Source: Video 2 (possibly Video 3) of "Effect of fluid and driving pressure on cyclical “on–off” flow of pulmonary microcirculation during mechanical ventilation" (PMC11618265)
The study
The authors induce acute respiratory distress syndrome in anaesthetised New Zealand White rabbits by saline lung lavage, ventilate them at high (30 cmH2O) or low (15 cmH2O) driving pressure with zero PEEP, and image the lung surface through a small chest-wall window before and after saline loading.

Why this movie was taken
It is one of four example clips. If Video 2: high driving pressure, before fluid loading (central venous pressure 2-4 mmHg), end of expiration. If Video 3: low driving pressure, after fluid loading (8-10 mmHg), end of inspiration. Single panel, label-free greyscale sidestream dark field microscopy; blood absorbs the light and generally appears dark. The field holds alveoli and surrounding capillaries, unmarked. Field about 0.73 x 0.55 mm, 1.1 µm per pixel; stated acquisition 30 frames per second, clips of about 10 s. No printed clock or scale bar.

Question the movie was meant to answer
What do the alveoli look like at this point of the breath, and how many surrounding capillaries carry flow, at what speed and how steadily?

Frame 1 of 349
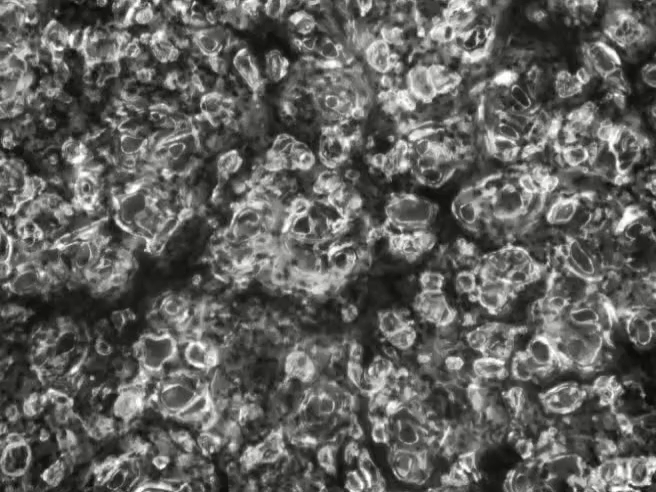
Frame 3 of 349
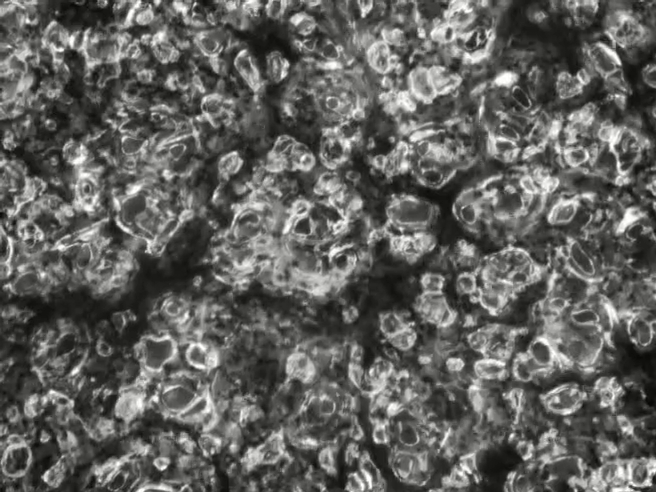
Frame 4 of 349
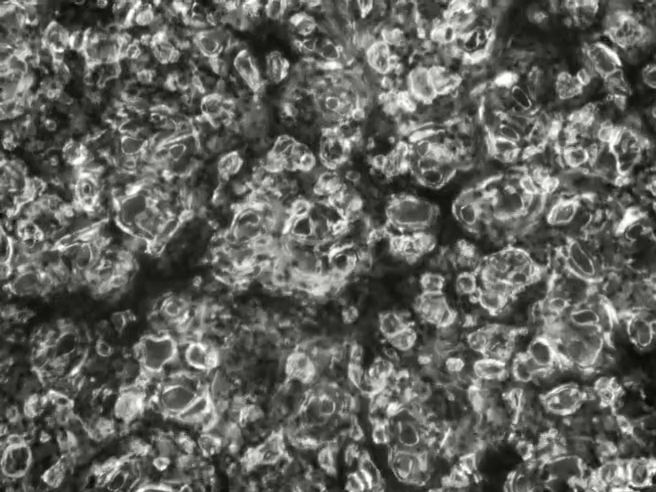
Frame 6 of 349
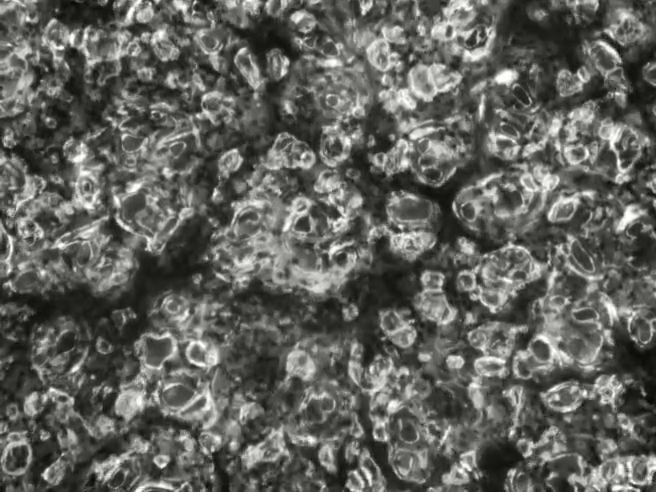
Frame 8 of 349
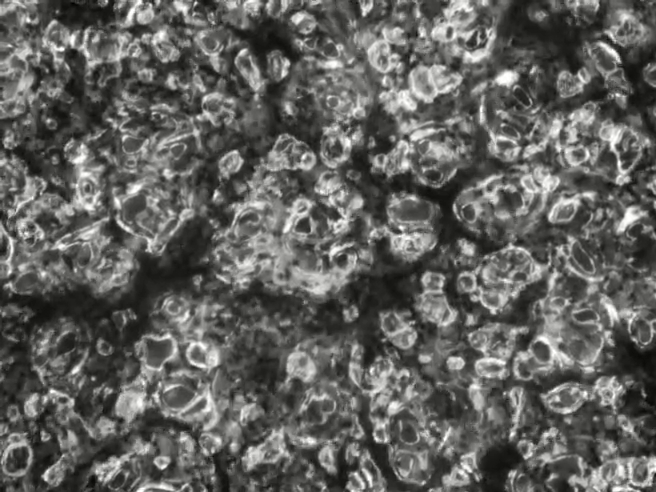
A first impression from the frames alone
One-sided shrinkage, then abrupt loss of an air space, with no recoil of its neighbours. Seen: in the kymograph the bright lower interface creeps toward a nearly stationary opposite edge for about 2.5 s. A blurred grey patch appears on the fixed side over roughly the last 10 frames, and the signal is then lost within a few frames near frame 78. The flanking bands keep their slow drift and cardiac ripple, with no clear jump toward the lost space. Established: alveoli share walls, so losing gas volume without replacement should pull the neighbours inward. Inference: one advancing wall and no recoil fit a liquid meniscus sweeping through the space, or a liquid bridge snapping shut, better than symmetric collapse. The loss would then be instability-triggered flooding during a pause. One line in one plane cannot exclude collapse in depth.

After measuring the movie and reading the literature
A tiny lung air pocket shrinks, then vanishes
In one clip of an injured rabbit lung, one air pocket about 30 micrometres across shrinks slowly for two seconds, closes within about half a second and stays closed, while five of seven nearby landmarks shift slightly inward.

What caused this event could not be tested: there is no depth image, labelled liquid, airway-pressure trace or second clear case. What follows concerns one air space in one clip.

A small, bright, rounded air space in this lavaged rabbit lung really does disappear. It starts about 30 µm across, smaller than a usual rabbit alveolus (general knowledge), so it may be a remnant or a trapped bubble. With frames aligned on the surrounding tissue, it loses area slowly for two seconds, then about ten times faster over frames 70-78. Little is left by frame 80, and it does not return by frame 349. Compression refreshes fall at other frames. The ring-shaped neighbour keeps its brightness; its sharpness dips and recovers, but the space stays absent.

Two parts of the first reading fail. The wrong wall was named: the field drifts upward, and in tissue coordinates the right wall stays nearly put while the upper left wall retreats, until both close after about frame 72. The claim of no recoil, drawn from one line in a drifting image, is not upheld either. Five of seven landmarks moved inward, averaging 0.32 px over all seven, the highest of 14 intervals; 13 partly overlapping controls gave -0.18 to +0.08 px. Against this, the ring and the tissue below did not move, only three landmarks exceeded all their own controls, and the shift partly fell back by frame 101. A synthetic spherical loss gives about 0.4-0.55 px, depending on how far-field motion is handled, and a flat one about 2 px. So small movement is what collapse of a small sphere predicts; it cannot be read as proof of liquid replacement.

Gas loss with accelerating closure is the best reading, about 55%. High surface tension in a washed lung would do this, but its action here is inferred. Flooding (about 25%) and movement out of the plane (about 15%) remain open, since dark liquid, blood and deeper tissue look alike. Inward bowing can also accompany flooding (PMC7105828).

Of seven candidate losses viewed in this movie, one has this course. Among the candidates viewed in two other movies, none does; a third was searched but its hits not viewed, and two movies drift too far to be fair controls.

The parts of the paper examined measure capillary flow and lung water and follow no air space through a clip. Collapse of single alveoli in surfactant-deficient lung is known, nearest in PMC2151879 and PMC2206429. What remains new is one well-resolved closing course, not a new process.

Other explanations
1. Liquid advancing from the upper/left (flooding), about 25%. Seen for: one-sided retreat to about frame 70; dark replacement; two adjoining landmarks that did not move. Against: inward shift in the other five. Untested: label-free dark field cannot separate liquid, blood and deeper tissue, and inward bowing can itself accompany flooding.

2. Interface tilting or sinking out of the plane, about 15%. For: single plane; slow field drift; temporary sharpness dip in the ring neighbour (138 to 118). Against: it shrinks to a strand instead of blurring as a whole, and is still absent when sharpness recovers (131).

3. Drift, compression or focus artefact, below 5%. Against: registration, persistence across refreshes. Drift explains only the reversed wall.

4. A liquid bridge snapping shut in a few frames near 78, below 5%. Against: the fast closure is continuous over about 12-15 frames. Single-frame events are blurred by interframe coding, so a last snap of the remnant is not excluded.

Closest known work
Nearest: PMC2151879 (Halter 2007; passages opened): in vivo microscopy of Tween-injured pig lungs; some alveoli collapse totally at expiration and re-expand, and unstable alveoli progressively derecruit over hours. Same: loss of single subpleural air spaces in surfactant-deficient lung. Left as new: only a frame-by-frame closing course for one small space in a nearly still lung, which stays shut for the remaining 9 s.

PMC2206429 (2007; passages opened): rat lungs, high pressure and low PEEP; a movie of alveoli popping open then quickly collapsing. Differs: breath-linked, reversible.

PMC7338482 (2020; passages opened): flooded, unstable and near-normal alveoli in mouse ventilator injury; faster stiffening at PEEP 0 ascribed to derecruitment; time-dependent collapse not assessable in its fixed tissue.

PMC7145899 (review; passages opened): collapse and reopening and the dispute over them.

PMC7105828 (review; passages opened): reports Perlman 2011, septum bowing towards a liquid-filled alveolus.

PMC4069582 (abstract opened): healthy rat alveoli enlarge slightly over plateaus; opposite sign.

PMC3061808 and PMC3966245: listed in searches only, not opened.

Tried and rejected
- First registration call failed on an unsupported argument; redone.
- Width fits: exponents 0.11-0.14 with closing time at its bound and an edge jump near frame 8; rejected. Area fits also poor. No mechanism claimed from an exponent.
- Bounding boxes in a check filled the window; centroids there include adjoining bright tissue; rays at 45, 90 and 225 deg are erratic or hit other tissue. Unused.
- Coarse displacement map: -0.72 px (inward) at 15-30 px, contaminated by the target; about -0.1 px at 30-45 px and none beyond 60 px. Replaced by landmarks. Strand controls range -1.06 to +0.40 px, so single landmarks are weak; controls overlap one another and are not 13 independent samples.
- A streak moving from x 100 to 90 in frames 78-90 vanishes at the frame 91 refresh; treated as a possible coding ghost.
- Census: target recovered as positive control (19.6). Losses/gains: main 25/13, file 2 50/33, file 4 27/21, file 5 1/1. Gains are common and many hits are flicker, drift or reflection, so counts are not collapse rates. Of 7 main losses viewed, three others persist ((34,222), (392,42), (186,36)) without the smooth profile. In file 4, moving arcs and bright patches look like surface fluid or reflections; the top file 5 hit switches on and off. File 2 hits were not viewed.

